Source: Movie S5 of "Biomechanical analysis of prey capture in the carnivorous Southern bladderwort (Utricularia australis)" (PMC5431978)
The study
The authors film single suction traps (bladders) of the aquatic carnivorous plant Utricularia australis together with one of its natural prey animals, the small planktonic crustacean Ceriodaphnia dubia, and compare the movements of trap and animal.

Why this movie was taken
It is number 5 of 14 recordings of an animal meeting a trap. A leaf fragment with one trap containing no visible prey was glued to a hollow needle and placed in a small water-filled cuvette with live animals. Lateral view in transmitted-looking grey-scale light through a stereo microscope; no stain, marker or genetic treatment; single panel. The trap has translucent flexible side walls, an entrance with a trapdoor carrying trigger hairs, and outer antennae and bristles. In the paper's still figures entrances face left; the orientation in this file may differ. Recorded at 10,000 frames per second (0.1 ms per frame), played at 10 frames per second; 196 frames. No clock or scale bar is printed.

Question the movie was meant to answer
How do the trap, its door, the animal and the contents of the trap move, if at all, and with what timing?

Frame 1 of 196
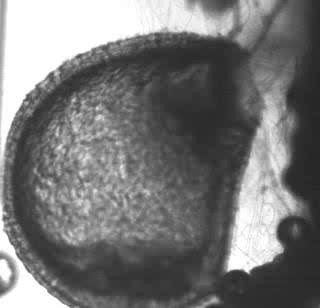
The organism is a single suction trap of *Utricularia australis*, seen from the side. Its translucent lateral wall is only a few cells thick and fills most of the view. The thick, opaque tissue at the upper right holds the entrance; a dark upright band inside it is probably the trapdoor seen edge-on, resting on its threshold. Slender antennae and bristles extend from this end and are thought to guide small animals toward the trigger hairs.

In *Utricularia* generally, glands pump water out of the lumen, so internal pressure falls and the flexible side walls bend inward, storing elastic energy. Touching a trigger hair makes the door buckle and swing inward; the walls then spring outward and draw in water and prey within milliseconds. At 0.1 ms per frame, the recording can separate door opening, wall recoil and the animal's movement.

The trap appears intact and at rest, with no recognisable prey inside. A smooth dark band runs just inside the rim around a bright centre. In another recording of this series, a set trap full of water shows wall cells reaching its margin without such a band, while free gas bubbles have just such dark edges. This lumen therefore probably holds a large gas bubble; traps handled in air are known to aspirate air (PMC4717191). A dark body beyond the antennae might include *Ceriodaphnia*, but I cannot identify it. Door contact and firing are not evident yet.

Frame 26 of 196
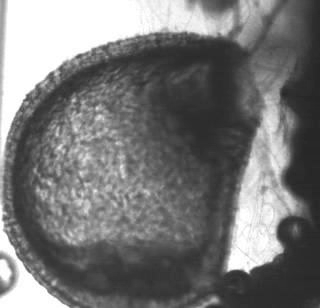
The trap stays closed and mechanically quiet over these 2.5 ms, while something just outside its entrance moves. The wall outline, lumen shading and entrance tissue hold their positions, so there is no sign of the wall recoil that would follow door opening. In other *Utricularia* recordings, suction is over within a few milliseconds of the door giving way, so this trap has probably not yet been triggered.

The upper edge of the dark body facing the entrance creeps steadily toward the trap and narrows the gap, while its lower edge stays nearly still. Local movement of this kind, with the trap at rest, fits a living animal shifting its body or a limb, and makes *Ceriodaphnia* more likely than before. Drift or suction would be expected to carry the whole body along. The still lower part could instead be the mount, and no contact with a trigger hair can be seen.

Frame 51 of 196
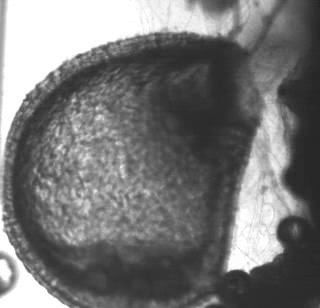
The trap still holds its closed, resting shape at about 5 ms, while the body outside keeps closing on its entrance. Its outer wall and the dark band that probably marks the door stay in place, so nothing yet shows elastic energy being released.

The upper tip of the dark body advances only a little further, at a slow pace, while the bulge below hardly moves. Fine strands just behind the tip shift against the body, so parts of it move relative to one another. Very faint, thin lines also lengthen from the tip across the gap and reach the front of the entrance by about 5 ms. This makes a live *Ceriodaphnia* stretching out an antenna or its bristles the likely reading, and the dark round spot at the tip is probably its eye. Such bristles could meet the trigger hairs while the body itself is still separated from the entrance tissue. Suction would be expected to produce a sudden, accelerating pull, so the animal's own movement or slow drift is more likely. Contact with a trigger hair is not resolved.

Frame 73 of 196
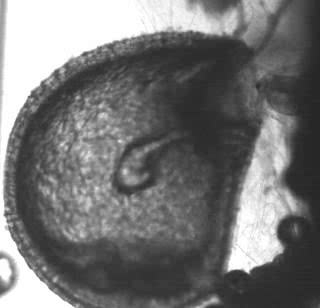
The trap fires: its door buckles and swings inward at about 6.5–6.9 ms, releasing the stored elastic energy. From about 5.9 ms the lower part of the dark door band begins to bulge slowly inward. From 6.5 ms it moves fast, the lower part leading the upper, and by 6.9 ms the band stands tilted into the lumen. Slow bulging followed by a quick swing matches the buckling and opening described in related traps, where opening takes about 0.5 ms (PMC4717191).

The animal, with a translucent head-like outline and dark eye spot, also speeds up at about 5.9 ms, moving roughly five times faster than before. A swimming stroke that touched the trigger hairs would explain both, but early flow from the bulging door could also pull it, and contact is not resolved. Once the door is open it accelerates further and reaches the entrance margin.

Wall movement follows the door within about 0.3 ms. From 6.7–6.8 ms the cells of the side wall shift toward the entrance and upper rim, and the rear margin and entrance rim move toward the animal by 1–2% of the trap's length. This fits wall recoil plus a reaction to inflow. At 7.0 ms a rounded, dark-edged finger appears inside the entrance; 0.2 ms later it is hooked and reaches about a third of the way across the lumen. That is too far for the door, so it is probably the leading water of the jet pushing into gas.

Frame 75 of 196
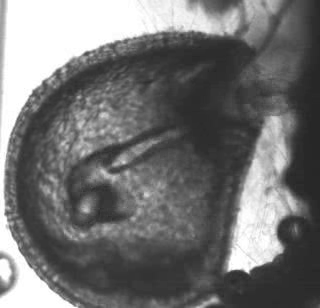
The firing trap is now driving a fast inward jet of water across its lumen, and the animal is accelerating into the entrance behind it. Between 7.2 and 7.4 ms the dark-edged finger lengthens from the entrance toward the rear wall, its front advancing roughly a fifth of the trap's length. It then folds back on itself, leaving a tapered finger on the entrance side and a curled mass beyond, as expected where a jet rolls over at its front.

Strong dark edges around a shape that changes this freely are what a water-gas interface would give. The side-wall texture ahead of and beside the finger still looks as it did before firing, so the simplest reading is water pushing into gas already in the trap. Gas drawn in from outside fits less well, because the only bubbles visible outside, on the mount, do not shrink. The door remains tilted inward in the dark entrance tissue.

The animal's eye spot moves further with each 0.1 ms and its head now overlaps the entrance. It lags the jet, probably because of its inertia and tight fit. The rear margin and the entrance end continue their small shift toward the animal, now about 1.5–2.5% of the trap's length. In published work traps deform mainly sideways (PMC3103537), so most of the recoil powering this inflow is probably along our line of sight.

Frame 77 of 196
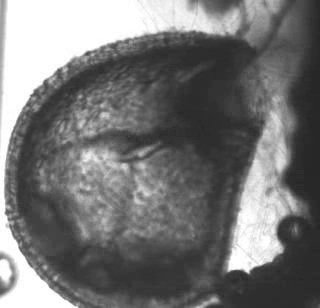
The trap's inflow now carries the animal through its entrance, completing most of the visible swallowing in about 0.2 ms. The head-like body that overlapped the entrance at 7.4 ms slides inward; at 7.5 ms only its trailing end still shows in the entrance, and by 7.6 ms it is hidden by dark entrance tissue. Its deeper position cannot be followed yet. The large dark mass beyond stays put, so most of that mass is probably mount or background and only its protruding upper tip was the animal.

Inside, the jet's curled front separates from the entrance-side finger. By 7.5 ms the detached piece lies near the rear wall with a trailing strand; 0.1 ms later it spreads into a dim patch along that wall while the finger shortens. Such pinching and flattening fits a slug of water that crosses the gas, strikes the rear wall and spreads along it. The finger probably shortens because the animal is now blocking part of the entrance.

The trap's entrance end is still shifting slightly toward the outside water, so wall recoil or its reaction has not finished. The door stays tilted inward and has not reclosed.

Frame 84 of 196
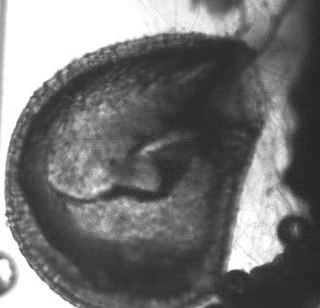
The trap is still taking in material, and a second, larger body now crosses its lumen after the first slug of water has broken up. By 7.8 ms the entrance-side finger has shrunk to a blunt hook. A thin strand sweeps along the lower wall toward the entrance and is gone by 8.0 ms, which suggests that water reaching the rear wall is turned downward and back.

A new dark-edged body then swells from the entrance, only 0.2–0.3 ms after the animal disappeared into it. It rounds into a dome at 8.1 ms and extends in the next 0.2 ms into a flattened lobe nearly reaching the rear wall, with a compact, dark-rimmed part trailing behind. The timing, and a size like that of the animal, suggest that this is the swallowed *Ceriodaphnia* arriving wrapped in water. In another capture of this series, an animal-sized, dark-edged body likewise emerges a few tenths of a millisecond after the prey enters. The thin leading lobe stretches too far to be a carapace and is probably water thrown ahead; the animal itself is not resolved.

A paler, textured strip widens along the lower rear rim, probably water collecting between the gas and the wall. The door is still tilted inward, and a narrow stream again enters behind the lobe.

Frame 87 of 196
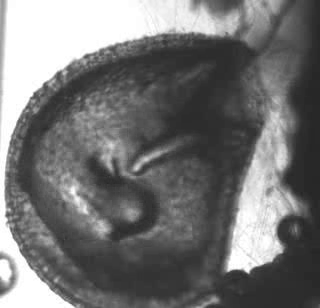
The trap is still taking in fluid, and the inflow now turns at the rear wall. At 8.4 ms the flattened lobe reaches the rear wall. Its front is swept down along that wall over the next 0.1 ms, and by 8.6 ms its sharp outer edge has broken up, leaving a bright, uneven streak. This supports the recirculation inferred earlier: water striking the wall is deflected downward and spreads along it. In other *Utricularia* recordings, prey and water also swirl away from the entrance along the trap wall (PMC4717191).

Behind it, the compact body with a broad dark border and bright middle rounds up and drifts more slowly toward the lower lumen. Short projections at its upper end could be appendages, which would fit the swallowed *Ceriodaphnia* inside a coat of water in the gas. A rounded pocket of water alone would have similar optics, and no eye or carapace outline can be made out.

The entrance-side finger lengthens into a narrow strand, as expected if water keeps streaming through the still-open door after the animal has passed. The trap's outline has nearly stopped moving, so the fastest part of the recoil is probably over.

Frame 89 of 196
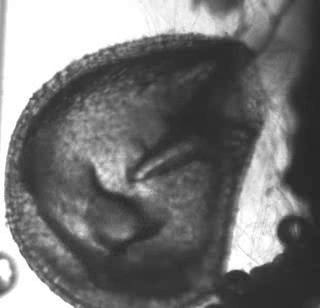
The trap's internal swirl is still running at 8.8 ms, carrying the dark-bordered body further down the lumen and reshaping it. Its rounded side facing the entrance draws out into a blunt point, the upper border smooths into an S-shaped edge continuing toward the rear wall, and the slender projection at its top is gone by 8.7 ms. Such remodelling shows that much of this outline is a soft water-gas interface sheared by the flow. A rotating *Ceriodaphnia* inside the water could also change the silhouette, so the animal is not excluded.

The entrance-side finger now thickens more than it lengthens, and its tip dips slightly, probably because water is still streaming in through the open door. The shading inside the rear wall broadens while the bright streak there shrinks downward, which fits water spreading along the wall and pushing the gas edge inward; changing side-wall curvature could add to it. The outer outline holds nearly still, and the door remains swung inward.

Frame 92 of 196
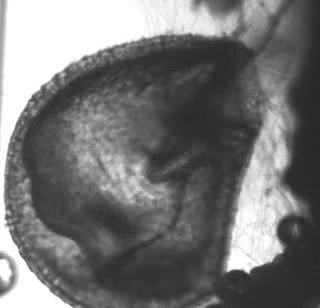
The trap's internal flow is still strong between 8.8 and 9.1 ms, and it breaks down the dark-bordered body in the lower lumen. The body's sharp upper edge blurs into a broad shadow within 0.2 ms, while its lower edge thins into a line. By 9.1 ms that line curves up toward the base of the entrance-side finger. Such a continuous, stretching boundary fits a gas-water interface between the side walls, as the body's water coat merges with water already lying low in the trap. The animal, if it was inside, is lost from view in the dark lower lumen; movement out of focus could look similar.

The finger shortens and blunts over the same interval, so the thickening I noted earlier did not last; the stream of water feeding it may be weakening or changing direction.

The inner shading at the rear wall becomes wavy, bulging outward midway and indenting below, while a textured strip outside the indentation widens. This fits water accumulating along the lower rear wall and pressing the gas edge inward, rather than movement of the wall itself, because the outer outline stays nearly fixed. The entrance end now begins to swing back from its earlier shift toward the outside. The door is still tilted inward.

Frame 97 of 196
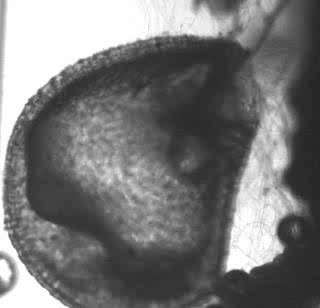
The trap's violent inflow appears to be waning, and its contents settle into a smoother arrangement. Between 9.1 and 9.4 ms the thin boundary crossing the lower lumen breaks up and vanishes. The finger withdraws toward the entrance, leaving a blunt, bright-centred remnant by 9.6 ms. Change is fastest up to 9.4 ms, then slows, as expected when the walls have released most of their stored elastic energy.

A broad dark band now runs smoothly along the rear and lower lumen. Its outer edge dips inward at the lower rear, while side-wall texture shows clearly on both sides. This fits the curved edge of one large gas bubble, with water between it and the rim. The same kind of band lay closer to the rim before firing, so the bubble was probably already inside and the water drawn in has pushed its edge inward.

The entrance end swings back to its resting position over this interval, about as far as it had moved toward the animal during firing. The animal is not identifiable. The door band is still tilted inward, so the trap has not reclosed.

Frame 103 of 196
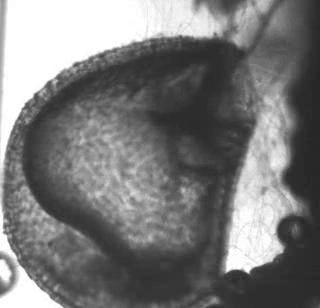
The trap's contents are now relaxing rather than being driven by a strong jet, and the large internal boundary rounds off between 9.6 and 10.2 ms. The squared corner at the lower rear retreats inward over several frames, leaving a smooth S-shaped edge, while the dark band there narrows and clear side-wall texture appears outside it. Surface tension would smooth a gas bubble's edge in this way, over about a millisecond at this size, as water fills the retreating corner. This supports the bubble reading, although changing side-wall curvature could contribute.

Near the entrance, the bright-centred remnant dims and widens into a pocket with a dark lower border, so some local flow or slow movement continues. It could be residual inflow, door tissue or part of the hidden animal.

The entrance end also tilts past its resting position, toward the rear, by about 2% of the trap's length. The glued trap may be rebounding from its earlier shift, or its profile may be changing as the side walls relax. The door band stays tilted inward, so closure has not begun.

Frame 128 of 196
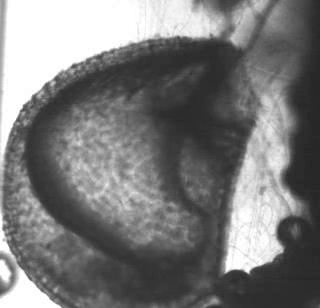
The trap's contents are settling toward a surface-tension equilibrium, as would be expected once the driving jet has faded. Between 10.2 and about 11.4 ms the S-shaped lower-rear edge straightens and then bows outward, leaving the presumed gas bubble with a smooth convex margin along the rear that then drifts only slightly inward.

On the entrance side, the small pocket elongates down along the wall, fastest between about 10.6 and 11.9 ms and more slowly by 12.7 ms. It now shows the same side-wall texture as the watery zone behind the bubble, and its dark curved border faces the bubble. The pocket is therefore more likely water displacing the bubble from this wall than door tissue or prey, which I had left open. This slowing growth could come from water redistributing as the interface relaxes, or from a weak residual inflow through the open door.

The trap's entrance end reaches its furthest rearward tilt at about 11.7 ms and then starts to recover. *Ceriodaphnia* is still not recognisable inside, and the door band remains tilted into the lumen.

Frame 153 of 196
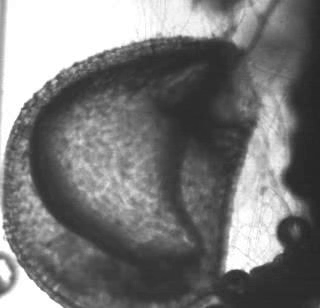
The trap's lumen is still rearranging slowly, as water works down between the presumed gas bubble and the entrance-side wall. Between 12.7 and 15.2 ms the watery pocket lengthens steadily down this wall and appears to join the water in the lower lumen. The bubble's lower corner peels away from the wall, leaving a narrow watery strip.

The bubble's rear margin also creeps inward, so its silhouette shrinks from both sides. The side-wall cell pattern inside it stays in place while the edges slide past, which supports a gas-water interface moving over fixed tissue. Late outward relaxation of the side walls, with a little residual inflow, could deepen the lumen and let the same gas occupy a smaller outline; slight compression as pressure recovers is another possibility.

The lower corner sharpens instead of rounding, so my earlier picture of simple surface-tension settling was incomplete: flow, or gas clinging to the wall, probably shapes it too. The door band does not move and still leans into the lumen, so a path for slow inflow remains open. The animal stays hidden.

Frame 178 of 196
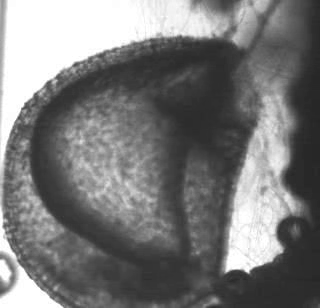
The trap's door now swings back toward its closed position, while the presumed gas bubble relaxes toward a simpler shape. From about 16.3 ms the dark door band, tilted into the lumen since firing, moves back toward upright, fastest between 16.9 and 17.3 ms, and the translucent patch in front of it darkens and narrows. Most of the band regains its resting stance relative to the entrance rim; its lower part remains slightly inward. The door was thus open for roughly 10 ms, within the 0.5–300 ms reclosure range reported for related traps (PMC4717191). A door that closes on its own elasticity would do so once inflow is too weak to hold it open. Whether it seals cannot be seen.

Between 15.2 and 17.7 ms the bubble's sharp lower corner draws steadily back from the entrance-side wall, while the concave edge above it moves slightly toward the entrance. The S-curve therefore straightens, and water widens the gap below. Opposite movements along one edge fit a reshaping bubble better than uniform compression, and the fixed side-wall cell pattern again suggests an interface moving over stationary tissue. The corner sharpening I noted earlier was therefore temporary, probably the mark of residual flow or wall contact that has now let go. The rear margin and outer wall barely change.

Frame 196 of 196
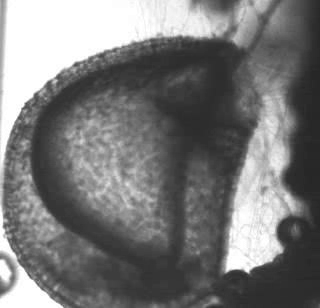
The trap's door now rests in its nearly upright position, and the presumed gas bubble keeps relaxing to the end of the recording, consistent with surface tension acting in a now weak flow. Between 17.7 and 19.5 ms the door band does not move measurably, so the return swing is over, although its lower part still leans slightly inward and sealing cannot be judged. The bubble's lower corner draws steadily further from the entrance-side wall and blunts. The edge above straightens and now slopes slightly rearward at its lower end, while the watery strip beside it widens. The side-wall cell pattern again stays fixed, and the rear margin and outer wall barely move, so any remaining wall recoil is too small, or too sideways, to see here.

Overall, the door swung open in about 0.4 ms, the violent inflow lasted roughly 2–3 ms after firing, and the animal's visible entry only a few tenths of a millisecond. The door swung back about 10 ms after opening, while the contents were still moving slowly. The animal's fate remains unseen. In *Utricularia* pumping the water out again takes far longer than this recording, about 15–30 minutes in *U. vulgaris* (PMC4717191).

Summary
The *Utricularia* trap works as an elastic suction pump. In other work, glands pump water out, the flexible side walls bend inward, and a touched trigger hair makes the door buckle, releasing that stored energy. Here the probable *Ceriodaphnia* crept toward the closed trap, reached out fine bristles, then sped up about fivefold at 5.9 ms. At nearly the same moment the door began to bulge inward; it swung open at about 6.5–6.9 ms. The walls shifted from 6.7–6.8 ms and a jet entered at 7.0 ms. The animal accelerated through the entrance and was hidden by 7.6 ms. A second, animal-sized body emerged inside at 7.9–8.1 ms, probably the animal wrapped in water. Its leading lobe reached the rear wall at 8.4 ms and was deflected downward, and the flow weakened after about 9.4 ms.

The dark-edged internal shapes are best read as water cutting into a gas bubble that probably already filled much of the trap, as in another recording of the series. Until 19.5 ms, water spread along the rear and entrance-side walls while the bubble's outline shrank and smoothed. The door swung back at about 16.3–17.5 ms.

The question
The movie answers most of this. Door: slow inward bulging from about frame 60, fast opening in frames 66–70, inward until about frame 164, return swing by about frame 176; sealing is not visible. Animal: slow approach until frame 59, a faster dart from frame 60, suction into the entrance over frames 69–77, with most of the swallowing in the last 0.2 ms. Trap: side-wall cells and outline shift from frames 68–69. The entrance end moves toward the animal by about 3% of the trap's length until frames 78–79, passes back through rest at about frame 97, tilts about 3% the other way by frame 118 and partly recovers. Side-wall bulging lies along the line of sight and cannot be measured. Contents: a fast water jet (71–77), a second body and recirculation (79–92), then slow rearrangement (97–196). Trigger contact and the animal's fate are not resolved.

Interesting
1. The trap probably held a large gas bubble before firing, yet still fired and swallowed prey. Compressible gas could store some of the underpressure and alter the inflow. I am fairly confident, because the rim band present at the start is missing from a water-filled trap of the same series, and outside bubbles did not shrink. Comparing suction in gas-filled and gas-free traps would test its effect.

2. Inflow came in two visible bodies about 0.8–0.9 ms apart. The second appeared 0.2–0.3 ms after the animal vanished into the entrance and was about its size, so it is probably the prey in a coat of water, with the animal briefly plugging the stream. A rebounding bubble is less likely. My confidence is moderate; firing traps without prey, or with stained prey, would decide.

3. The animal's dart and the door's first bulge began within about 0.2 ms of each other. The stroke may have touched the trigger hairs, or the bulging door may have pulled the animal. My confidence in the timing is good, in the cause low. A close view of the trigger hairs would settle it.

